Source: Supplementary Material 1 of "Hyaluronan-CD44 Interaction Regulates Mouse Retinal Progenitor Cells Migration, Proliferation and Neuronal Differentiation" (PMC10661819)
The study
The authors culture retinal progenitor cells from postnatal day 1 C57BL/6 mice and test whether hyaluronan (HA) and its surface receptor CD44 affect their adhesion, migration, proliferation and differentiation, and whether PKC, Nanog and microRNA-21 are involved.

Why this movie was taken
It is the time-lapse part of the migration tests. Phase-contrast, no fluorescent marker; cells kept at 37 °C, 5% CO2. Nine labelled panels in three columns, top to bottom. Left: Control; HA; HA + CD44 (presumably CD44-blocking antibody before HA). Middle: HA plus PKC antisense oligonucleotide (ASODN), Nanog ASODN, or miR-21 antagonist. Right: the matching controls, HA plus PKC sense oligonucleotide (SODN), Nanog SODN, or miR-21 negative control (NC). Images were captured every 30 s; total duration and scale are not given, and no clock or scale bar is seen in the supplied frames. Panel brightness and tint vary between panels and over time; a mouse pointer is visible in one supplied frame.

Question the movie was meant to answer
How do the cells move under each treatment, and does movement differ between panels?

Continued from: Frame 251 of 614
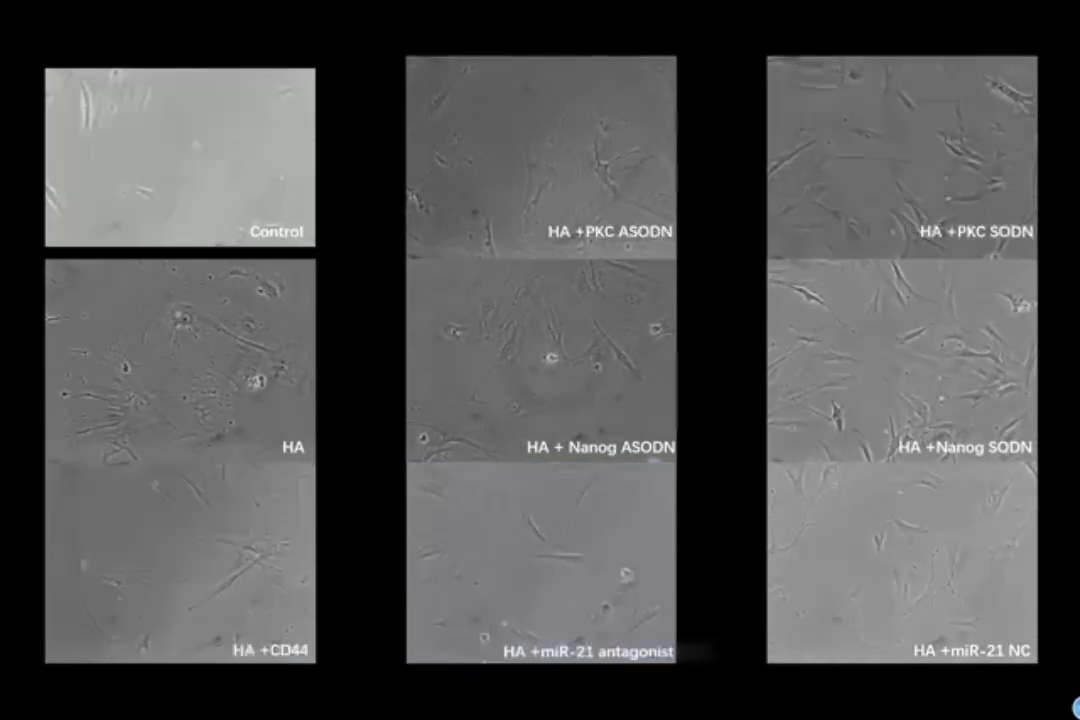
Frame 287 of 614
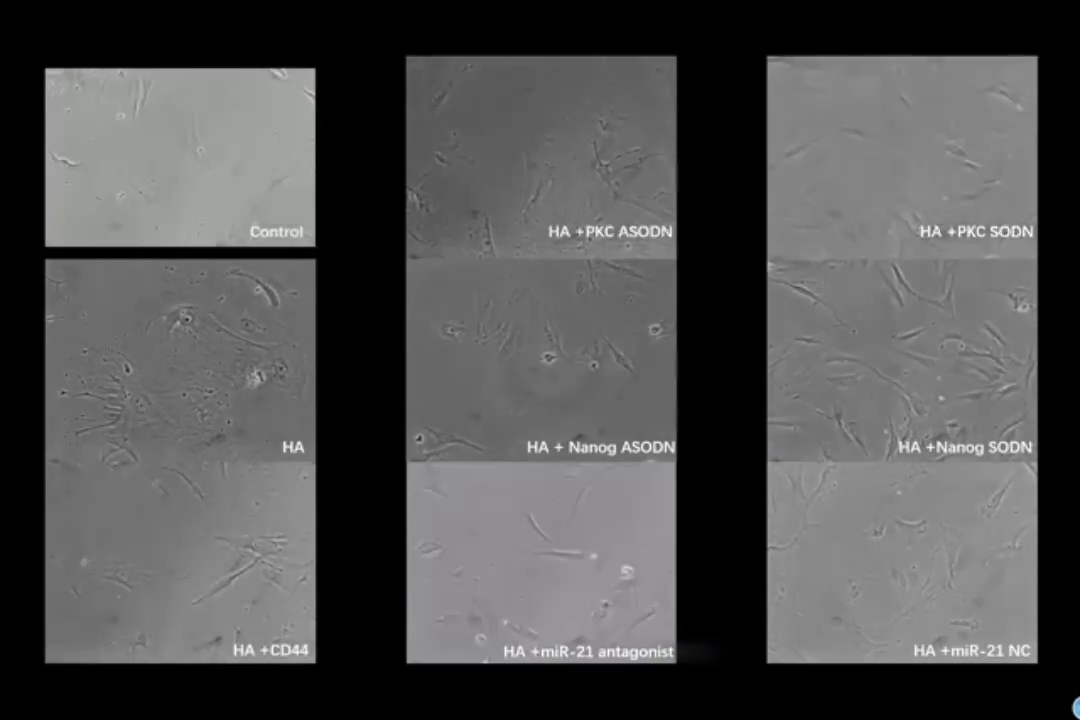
The Nanog SODN progenitors are rebuilding processes cell by cell. The compact cell at lower left keeps lengthening into a branched spindle, and a cell near the top reaches its neighbour through a curved bridge. Actin-driven extension followed by new adhesions or contact probably produces this. The bridge and spindle match the opening, so they are the same events replayed, but their staged appearance now supports real spreading. The upper-left cell's thin tail comes back into view rather than growing, since it was there at the restart.

With HA, the compact body near the top right lengthens gradually into a long curved cell. With miR-21 NC, one small branched cell draws in while others hold.

Control cells are replaced all at once by their opening arrangement, so that record has restarted too. PKC SODN cells fade in place as the background brightens, without detachment. The miR-21 antagonist pair stays put while a bright rounded body arrives at the tip of its straight spindle, first slightly apart and then touching; it is probably a loose cell or debris settling, as seen early in the movie. PKC ASODN cells barely move. Nanog ASODN spindles also keep their layout, but the rounded cell loses its smooth halo and turns angular, suggesting a change of adhesion.

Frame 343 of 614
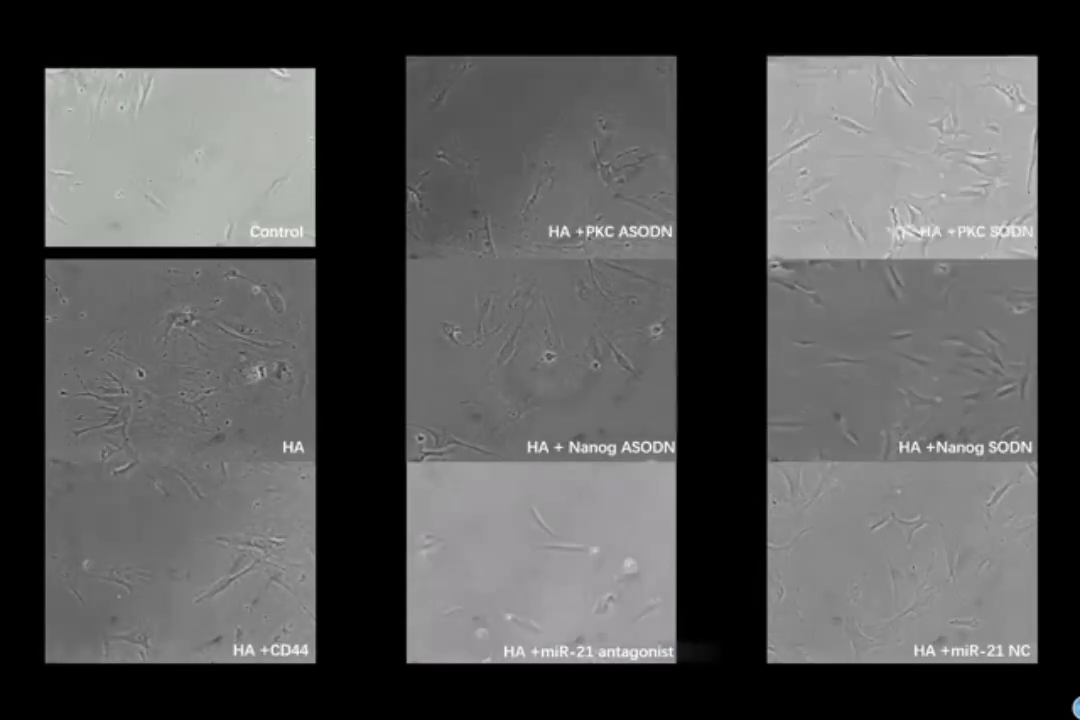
Two linked progenitors with Nanog SODN are losing their contact. The curved bridge near the top thins and then breaks, while the spindles at both ends stay spread, so the link gives way without either cell rounding. Probably adhesions along the thin process release and actomyosin pulls the ends in. A compact bright cell comes into view at the field edge just beyond the right-hand spindle; since that spindle remains beside it, it is probably a separate cell. A round cell at the upper-left corner loses its smooth outline and flattens. The long process of a cell lower in the field is lost only as contrast falls, so its retraction is not certain. All this belongs to the replay, so it shows how these cells detach from one another without adding evidence of motility.

With PKC SODN, the spindles return with contrast, but a bright body forming at the lower edge looks like real rounding or crowding. With miR-21 NC, two neighbours near the top meet to form a curved chain, and one grows a downward fork. PKC ASODN cells and the miR-21 antagonist pair hold position. Nanog ASODN cells remodel on the spot: the left-hand cell sends a curved process to its neighbour.

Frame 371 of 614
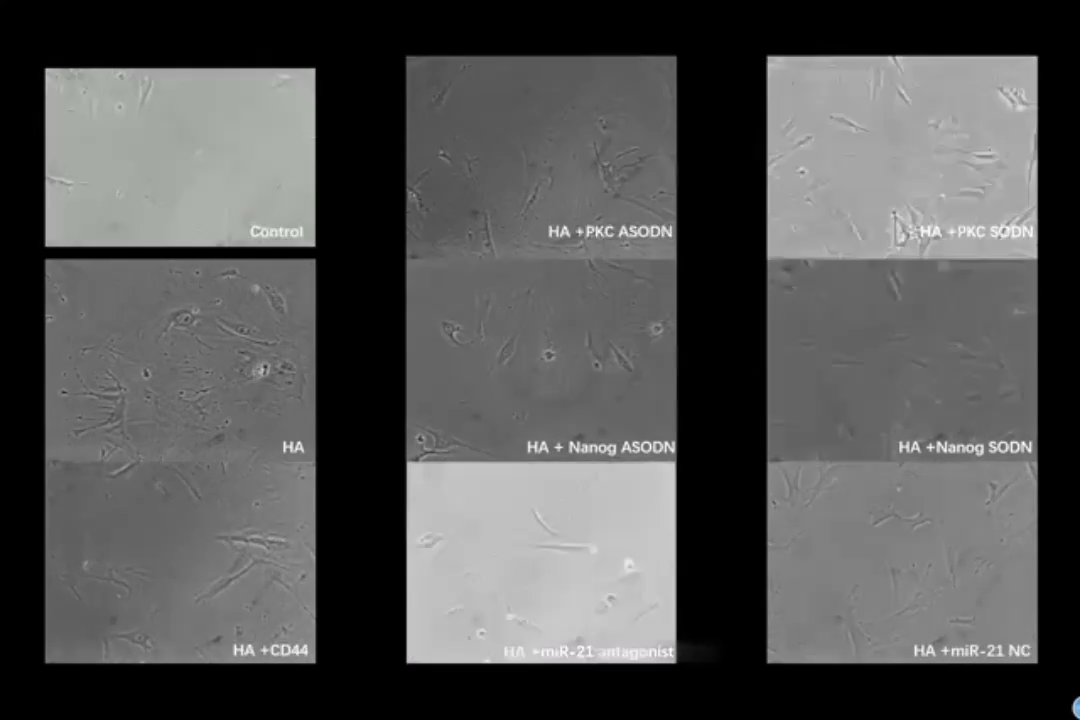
The progenitors mostly hold their adhesions, and the clearest remodelling is with miR-21 NC. In the curved chain near the top of that field, one cell loses its downward fork while its link to the neighbour persists, and the neighbour sprouts short upward processes. Retracting one protrusion while extending others is how such a cell would re-aim its traction. The same exchange was seen earlier in this panel, so it is a replay.

With HA + CD44, the row of cells above the stationary diagonal cell begins to pack together and brighten, probably as contraction thickens them, so this field is not static. Under Nanog ASODN, the cell just right of the rounded one thickens into a spindle before contrast drops, which supports slow residual remodelling; the late loss of the finest processes there is only lost visibility. The same applies to the late fading with Nanog SODN, where many cells dim at once, and to the shorter-looking processes of the stationary pair with miR-21 antagonist.

PKC ASODN cells barely change. PKC SODN cells also largely keep their places, so this interval does not strengthen the treatment contrast.

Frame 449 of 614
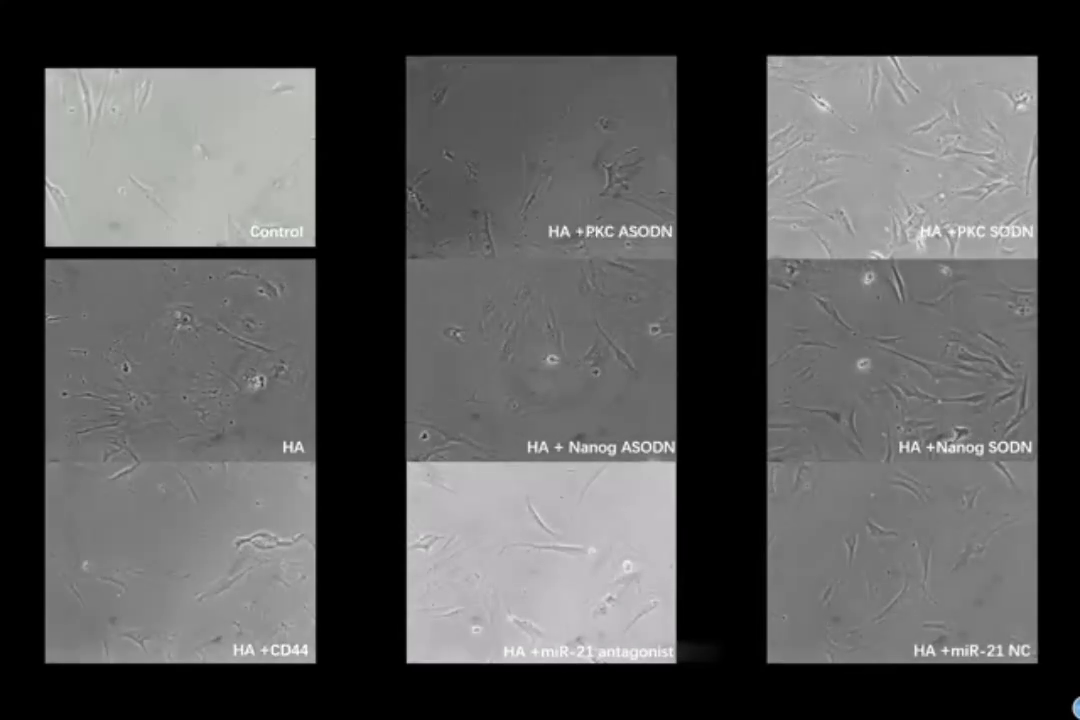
Two progenitors with Nanog SODN again trade spindle shape for rounding, probably on the way into mitosis. The one left of centre thickens mid-body and draws in its ends. The other, near the top, first forms one arm of a V with the tip of the upper-left cell; it then swells into a bright rod, lets go and collapses upward into a sphere, while its partner stays spread. This is a different cell from the pair joined by the curved bridge, which lies on the other side of the top spindles. The lower-edge cell is bright and compact, then flattens. This closely matches the earlier sequence, so it is a replay, not extra divisions; no daughters separate.

The upper-left spindle shortening with PKC SODN and the HA + CD44 chain tightening beside its stationary diagonal cell also repeat earlier changes. HA, Nanog ASODN and miR-21 NC cells each return in one step to their opening arrangement, so those records restart here. Before its restart, the Nanog ASODN rounded cell has become a dark body drawn out upward and its right-hand neighbour a narrow spindle, so this field does remodel slowly. Before theirs ends, miR-21 NC neighbours part again. PKC ASODN cells and the miR-21 antagonist pair hold position, apart from slow thickening of the branched PKC ASODN cell.

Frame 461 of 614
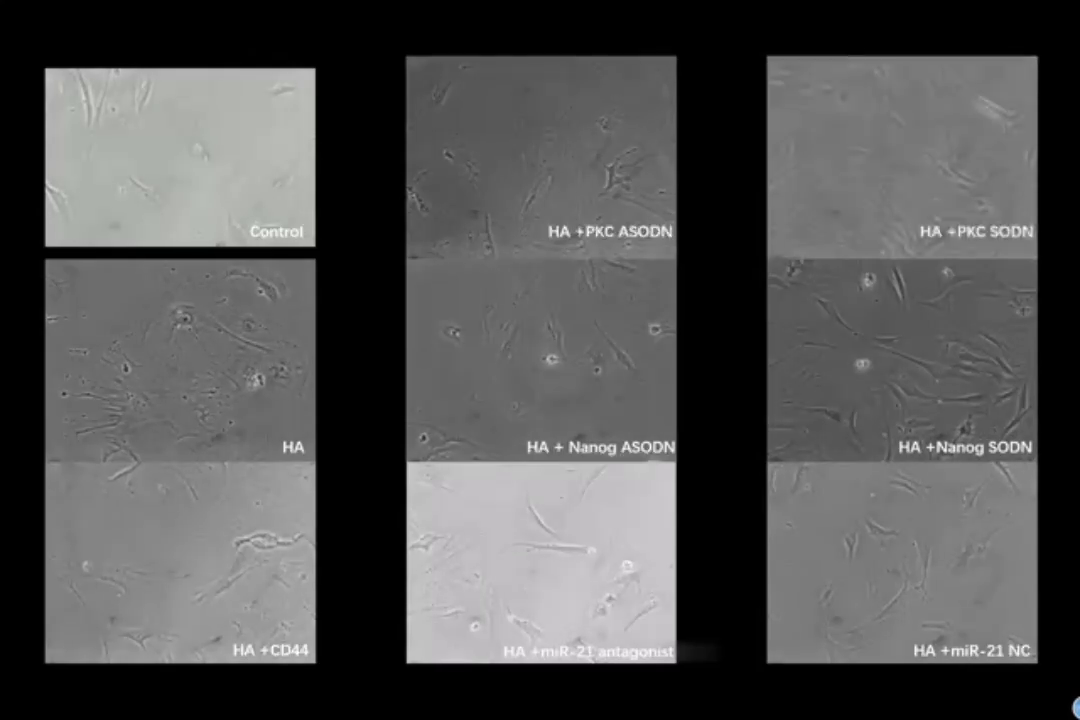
The progenitor left of centre with Nanog SODN goes from a compact, lengthened body to two side-by-side lobes without moving, then holds that shape. This is the form expected when an actomyosin ring pinches a mitotic cell in two while the daughters are still rounded and weakly spread. The upper rounded cell stays bright but is less clearly divided, and the lower-edge cell darkens and flattens as it regains adhesion. These changes match the earlier pass, so they confirm the order of events in the same cells without adding divisions, and no daughters re-spread.

With PKC SODN, the upper-left cell finishes shortening from a rod to a compact bright body that still trails a thin process, probably mitotic entry. The whole field then turns soft at once, at the same stage as before, so the record has very probably restarted; the cell's fate is unrecorded, and nothing shows detachment.

One miR-21 NC cell seems to lengthen along a curved process, also as before. PKC ASODN, HA + CD44 and miR-21 antagonist cells stay put, while Nanog ASODN processes mainly fade around the round cell, which keeps its smooth halo.

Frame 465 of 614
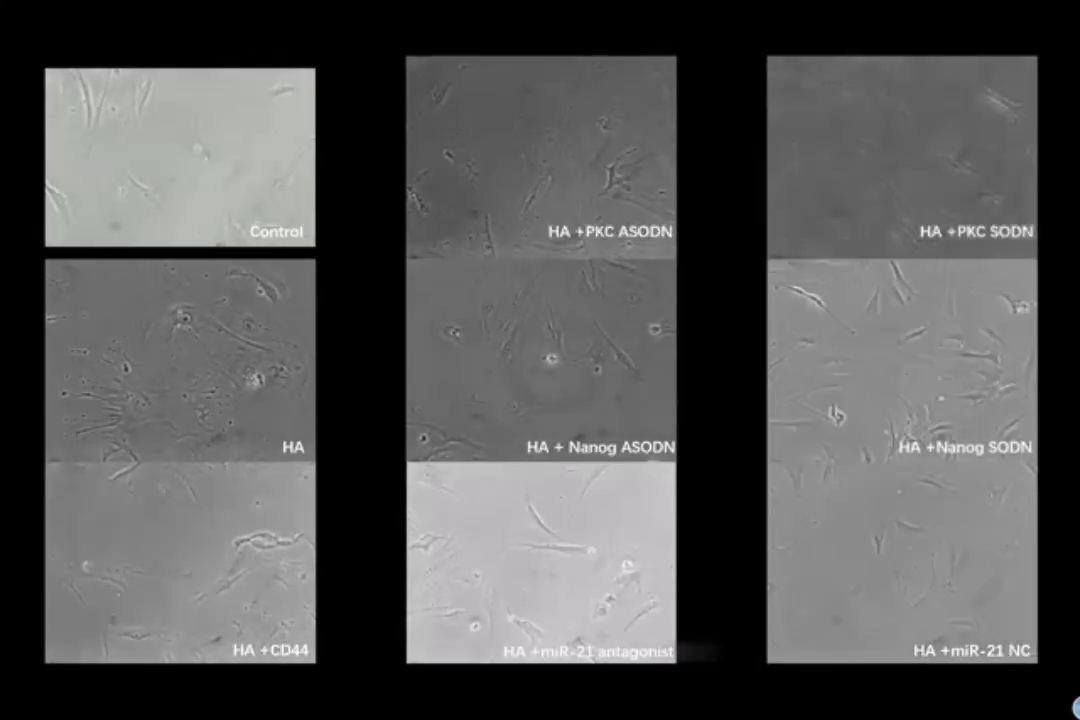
The Nanog SODN progenitors show no new behaviour before their record ends: the cell left of centre keeps its two rounded lobes in place, as expected late in division, while its spindle neighbours keep their shapes. Both spheres then vanish as the whole field returns to its opening arrangement, with the elongated cell or pair at upper left and the compact cell at lower left. Cells could not re-spread together so abruptly, and this is the same break after the same lobed stage as before, so a restart now looks nearly certain. Whether daughters separate, regain adhesions and crawl apart therefore remains unrecorded.

The miR-21 NC cells fade and their neighbouring spindles shift together, keeping their spacing, which indicates field displacement rather than individual crawling. PKC SODN cells also lose contrast in place, without evident detachment. Control, HA, PKC ASODN, Nanog ASODN and miR-21 antagonist cells hold their shapes; this interval is too short to compare treatments.

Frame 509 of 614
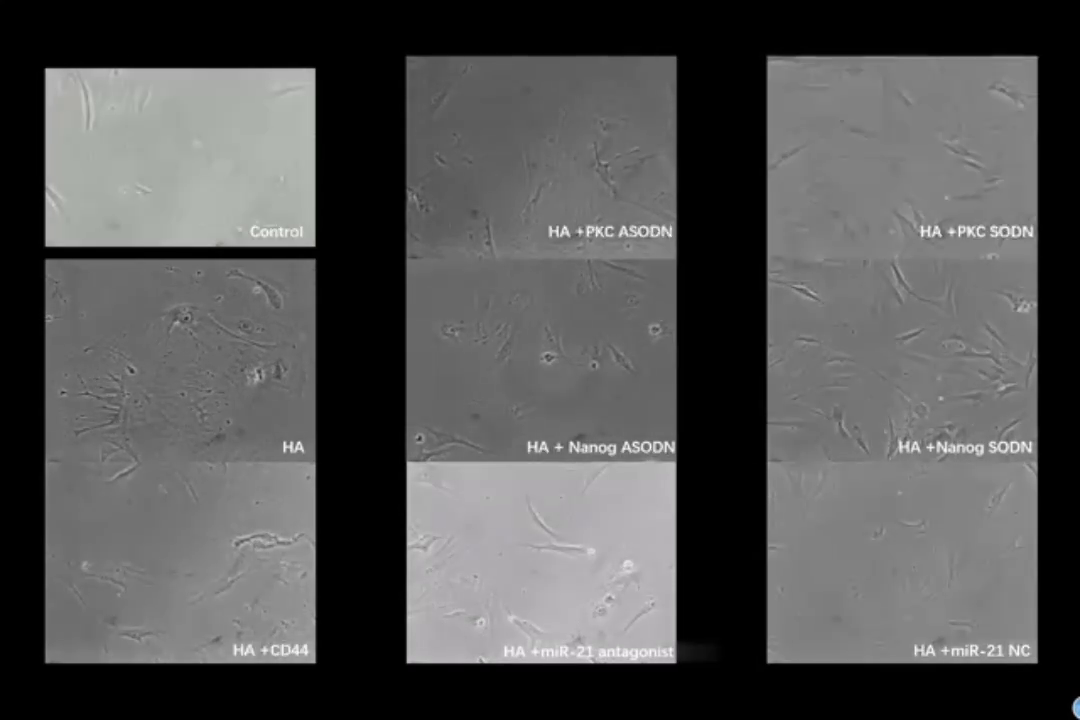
Under Nanog SODN, the progenitors rebuild their adhesions as at the opening. The compact cell at lower left darkens and lengthens in place over several steps, as expected when new protrusions grip and flatten the body. Near the top, a curved process reappears between neighbouring cells. The upper-left cell's long thin tail becomes hard to see, but its body keeps its place and shape, so the tail has probably lost contrast rather than withdrawn. All of this repeats the opening, so it adds no new motility.

HA cells at lower left again show clearer branches, and the top-right cell broadens, also as before. PKC SODN spindles return with contrast, then fade in place.

PKC ASODN cells change early and in one step: the thick branched body becomes a thin branched cell, as at the opening. This is a restart, so the slow contraction seen up to this point is the real change. Nanog ASODN cells keep their layout while the rounded cell loses its halo and turns angular, and their processes dim late. With miR-21 NC, a forked cell near the top draws in gradually and then contrast drops, so this is slow retraction, not a cut. The miR-21 antagonist pair stays put.

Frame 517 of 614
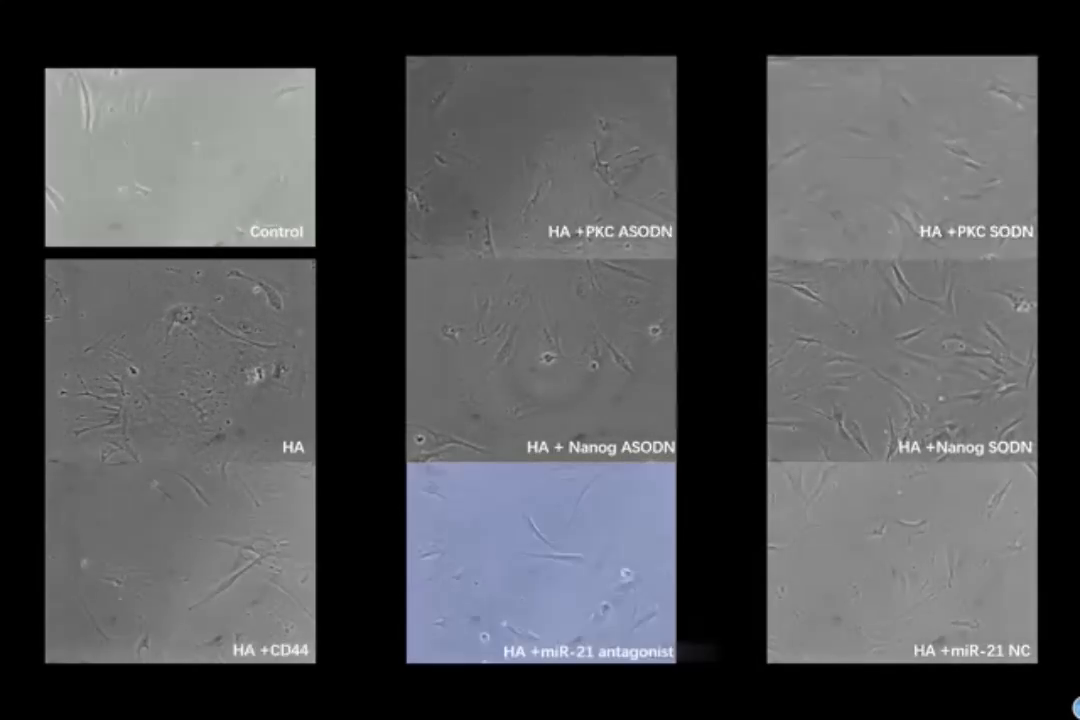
With HA + CD44, the progenitors did not break up their chain: they hold still, then the jagged chain is replaced at once by spindles fanned around the diagonal cell. It is the same too-fast change as before, so this clip has restarted. The miR-21 antagonist field also changes at once: the bright body at the spindle tip vanishes, nearby thin processes disappear and the opening arrangement and tint return, so it has restarted as well.

Each break sets the end of a record beside its beginning. The miR-21 antagonist pair lies almost where it did before, suggesting stable adhesions and little net travel, although a few neighbours have put out processes. HA + CD44 cells end up strongly rearranged above the diagonal cell, so probable CD44 blockade leaves considerable local remodelling. Without known durations, neither gives a speed.

Nanog SODN spindles sharpen in place, and the upper-left cell's thin tail is visible again, confirming that it had only lost contrast. The extra miR-21 NC and Nanog ASODN processes likewise suggest improved visibility rather than growth. Control, HA and PKC ASODN cells hold their shapes.

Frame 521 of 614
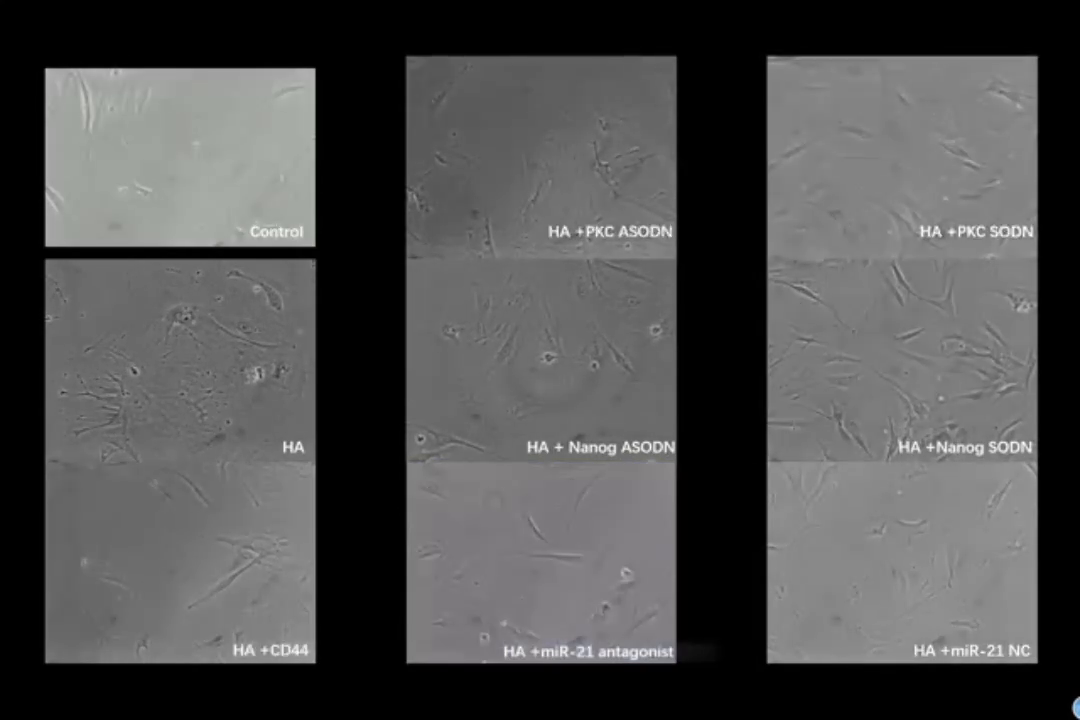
The progenitors do not visibly crawl, divide or detach over these four frames. With miR-21 antagonist, the paired spindles, the rounded cells and their small neighbours keep their relative positions while the whole field changes tint in one step. The pair's upper spindle seems to lose its lower tip, opening a gap to its partner, but other thin processes dim at the same moment, so this is probably lost contrast rather than adhesion release and retraction. The same tint change followed the earlier return of this panel to its opening arrangement and did not move the cells then either.

HA + CD44 cells keep their fan around the diagonal cell, with its finest processes fading, and PKC SODN spindles sharpen in place. Nanog ASODN, PKC ASODN, control and HA cells also hold their shapes. Because this stillness is shared across treatments over a very short interval, it says nothing about miR-21 or the rest of the pathway.

